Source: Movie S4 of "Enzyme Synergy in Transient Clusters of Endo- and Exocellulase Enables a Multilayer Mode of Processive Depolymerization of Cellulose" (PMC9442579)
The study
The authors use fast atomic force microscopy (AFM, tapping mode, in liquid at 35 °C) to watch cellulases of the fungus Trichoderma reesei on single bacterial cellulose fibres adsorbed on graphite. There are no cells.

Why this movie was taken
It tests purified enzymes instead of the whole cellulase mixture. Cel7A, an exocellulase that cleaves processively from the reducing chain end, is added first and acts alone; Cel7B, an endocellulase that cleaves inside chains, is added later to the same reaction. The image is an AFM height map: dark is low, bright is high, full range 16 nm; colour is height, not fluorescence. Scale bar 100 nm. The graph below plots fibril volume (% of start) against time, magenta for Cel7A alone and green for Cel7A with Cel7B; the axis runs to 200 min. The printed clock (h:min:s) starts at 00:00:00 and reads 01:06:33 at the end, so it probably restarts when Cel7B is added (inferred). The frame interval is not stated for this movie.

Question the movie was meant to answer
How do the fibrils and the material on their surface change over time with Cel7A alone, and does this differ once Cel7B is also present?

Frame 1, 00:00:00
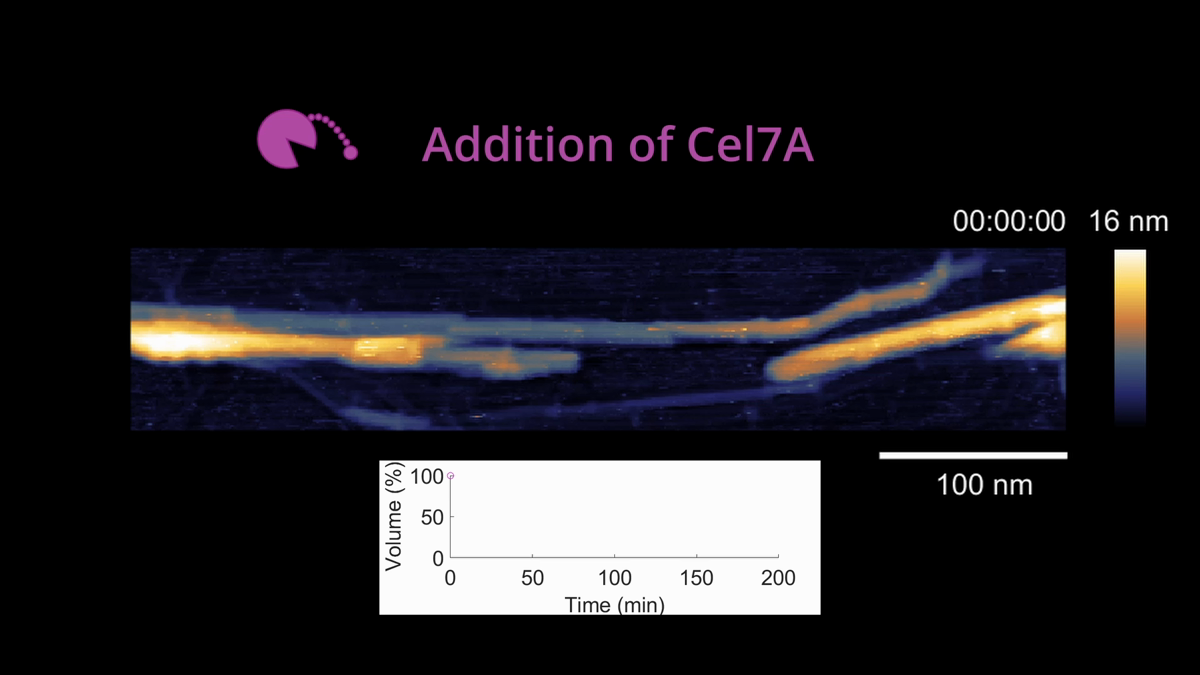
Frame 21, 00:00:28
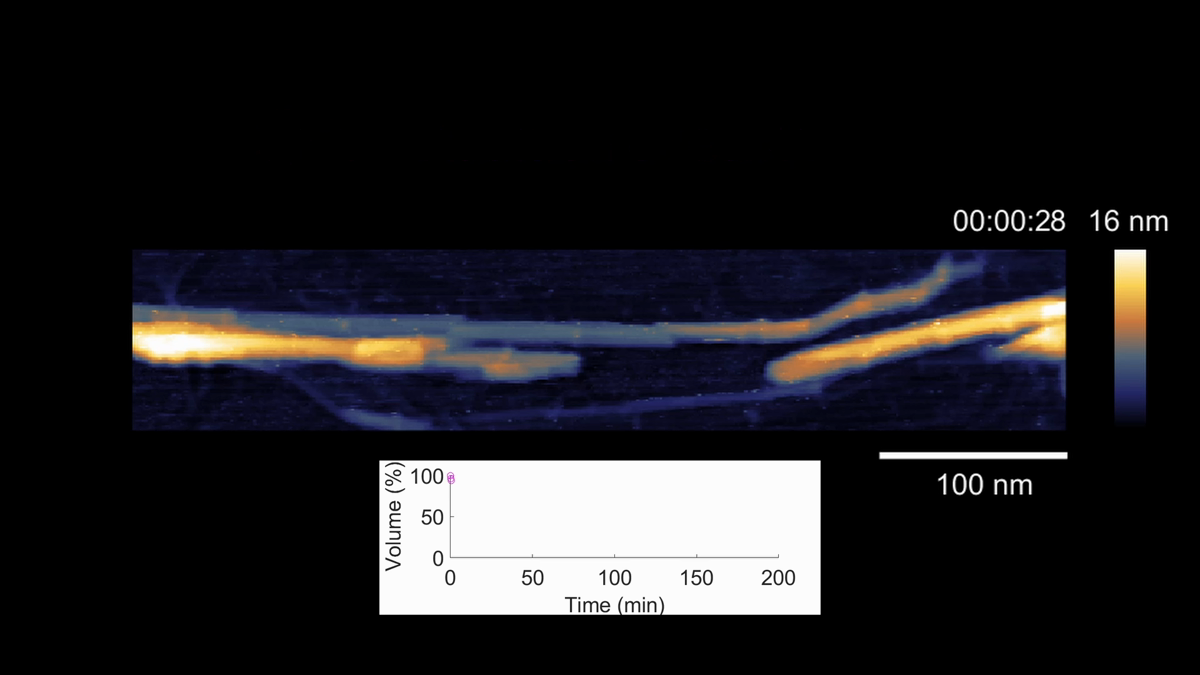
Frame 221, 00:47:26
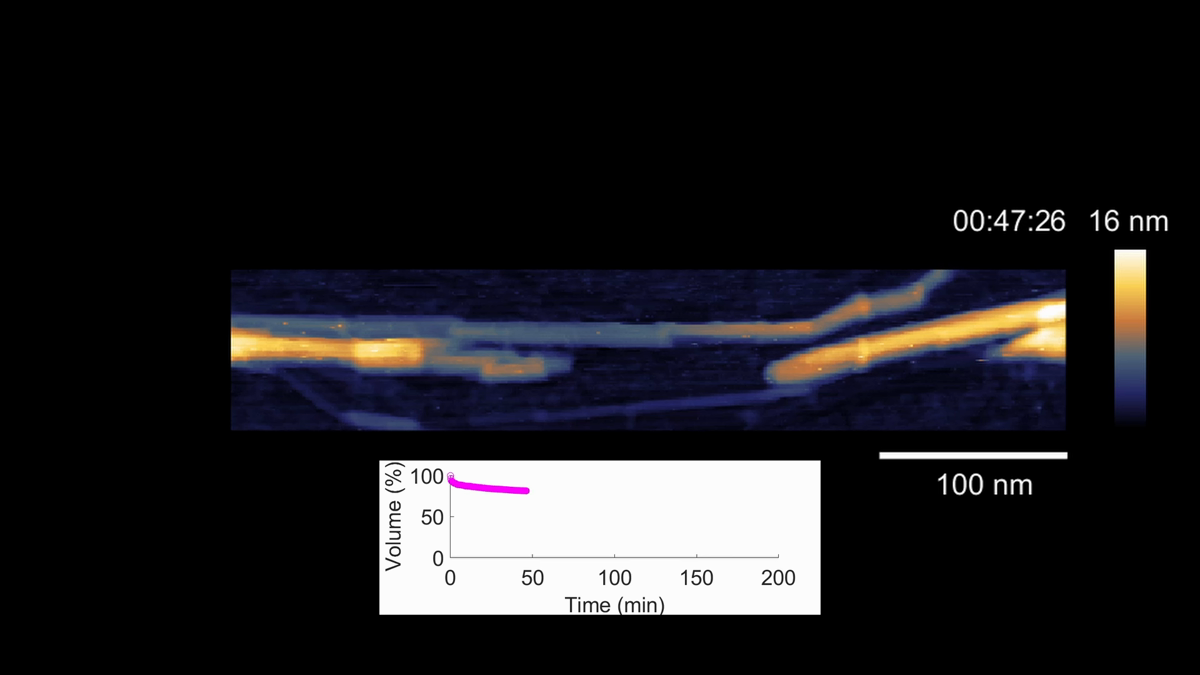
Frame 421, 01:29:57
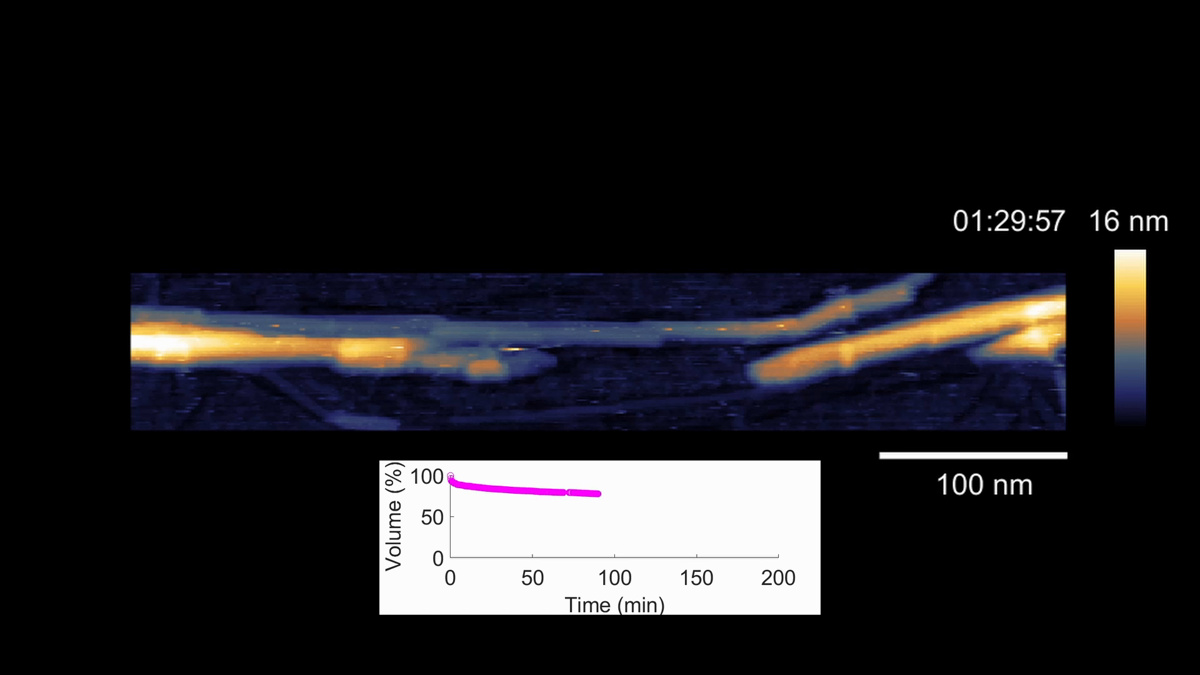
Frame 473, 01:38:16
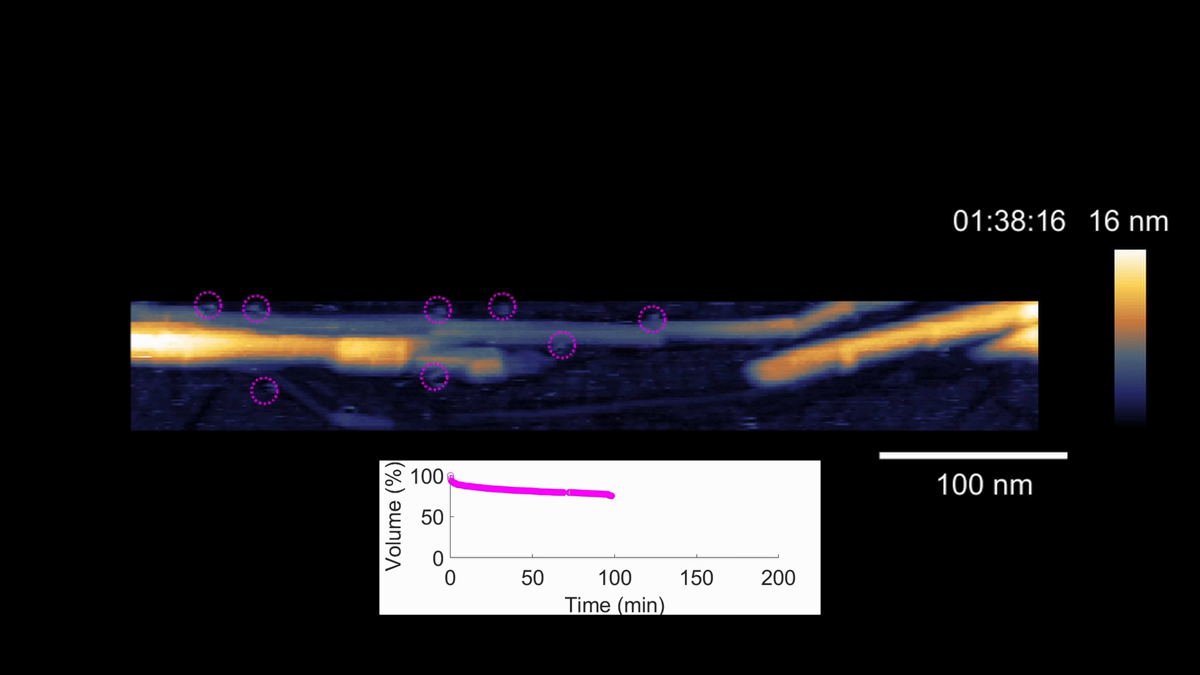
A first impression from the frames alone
Boundaries visible before digestion seem to predict where later losses stop. Seen: the bridging fibril has a step in width and height from the first frame, and it stays at nearly the same distance from the opposite blunt end through the Cel7A phase and to 00:10:14 with both enzymes. When the fibril burns back, its free end rests near that same distance (00:12:56-00:15:27; see 00:14:49). Likewise the left block's inner edge is visible at the start, and the loss at 00:22:45 stops sharply near it. Inference: stacked segments with their own ends may act as units, so a burst clears one unit and then waits at its boundary for a new start. The pauses would then be set by old structure, not only by random Cel7B cuts.

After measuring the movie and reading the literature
Some pauses in cellulose loss match old steps
When two enzymes together eat back one cellulose fibril in bursts, two of its four long stopping points lie close to height steps that could be seen earlier, but over all stops the agreement is no better than chance in most tests, so the idea that old structure sets the pauses is only partly supported.

Does structure visible before Cel7B decide where a fibril later stops being eaten? The test that matters came out against a general yes. Using steps detected in the last Cel7A window, only 1 of 4 long rests and 3 of 10 rests of any length lay within 5 nm of a step, about what chance gives. Over all window and threshold choices, two of eight for the long rests fell just under p=0.05, uncorrected; none did for all ten rests.

The reader's example is nevertheless there. I aligned frames on graphite texture with the cellulose masked and plotted height against position and time along the bridging fibril. The step midway along the bridge is real, though not fixed: it moved about 10 nm during the Cel7A phase, and was at 758 px just after Cel7B. With both enzymes the free end rested at 848, 761, 673 and 524 px for two minutes or more. The 761 rest lies 1.6 nm from that step, which was too weak to pass threshold in the last Cel7A window. The 524 rest lies 1-3 nm from a strong step seen from the start. So 2 of 4 long rests match an earlier feature. The 848 and 673 rests do not match the last Cel7A window; near them there were only features from other times. Weak steps at 630 and 554 were crossed. On the left block the loss stops sharply, but about 11 nm from the left edge.

In one fragment of Movie S2, with the whole enzyme mixture, 2 of 2 stops lie within 1 nm of steps in the first window. This was not blind, a third step gave no stop, and one boundary was not detected midway. The source caption already describes this fragment as three segments attacked in turn.

At 2 of 5 main stops in S4, a partial-thickness edge made after Cel7B preceded the full halt by minutes. This has no chance control.

Stops are 36-47 nm apart, close to the 40 nm mean run the paper reports, so run length alone is a serious rival. The group's earlier paper also describes regularly spaced defects that need not show in height, so a miss in height does not exclude old structure. Cause is untested throughout.

The paper plots this fibril's volume in bursts (Fig. 3d,e) and ties defects and loose ends to where clusters start. I found no comparison of stops with earlier steps for S4. What is left as new is a small measurement in one fibril and one fragment.

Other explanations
1. RUN LENGTH or random Cel7B cuts (about 25%). For: main stops are 36-47 nm apart, close to the paper's 40 +/- 28 nm run; S4 matches near chance. Against: S2 matches; the 524 rest at a strong old step.

2. HIDDEN REGULAR DEFECTS (about 15%; could also underlie the best explanation). The group's earlier paper says defects are regularly spaced and can occur without a visible height feature. For: the even spacing, and rests with no height step. Against: none measured; height data cannot test it. This also means the misses above do not exclude old structure.

3. THICKNESS. The front may simply slow at a thicker overlap. For: at 524 the retained side is thicker. Against: at 761 the lost side was thicker. Not exclusive of the others.

4. DRIFT OR RENDERING (under 5%). Against: fibril-independent registration, graphite texture lines up.

5. AFM TIP removal of pieces: the authors note it for S3; not testable here.

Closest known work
PMC9442579 (source; opened): segment-by-segment attack in the Movie S2 caption and this fibril's volume steps in Fig. 3e. Left as new: stop positions measured against earlier height steps, in one S4 fibril and one S2 fragment.

PMC8576811 (opened, passages): ordered and less ordered domains alternate, the latter being preferred start sites; some defects are invisible in height; neighbouring fibrils can be degraded in opposite directions. Same structural frame; no stop positions in the passages read.

PMC9968341 and PMC8390518: search hits only, not opened.

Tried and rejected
Drift as the cause. Stops predicted by steps before Cel7B: not above chance in the last Cel7A window; few stops, so low power. The first S2 kymograph failed (colour table read from wrong rows) and was redone. Clock OCR had isolated errors that were smoothed. Rest counts depend on the definition (7 px, 0.6 min). Correction to my first draft: distances for the 848 rest were overstated, and two, not one, of eight choices reached p just under 0.05.

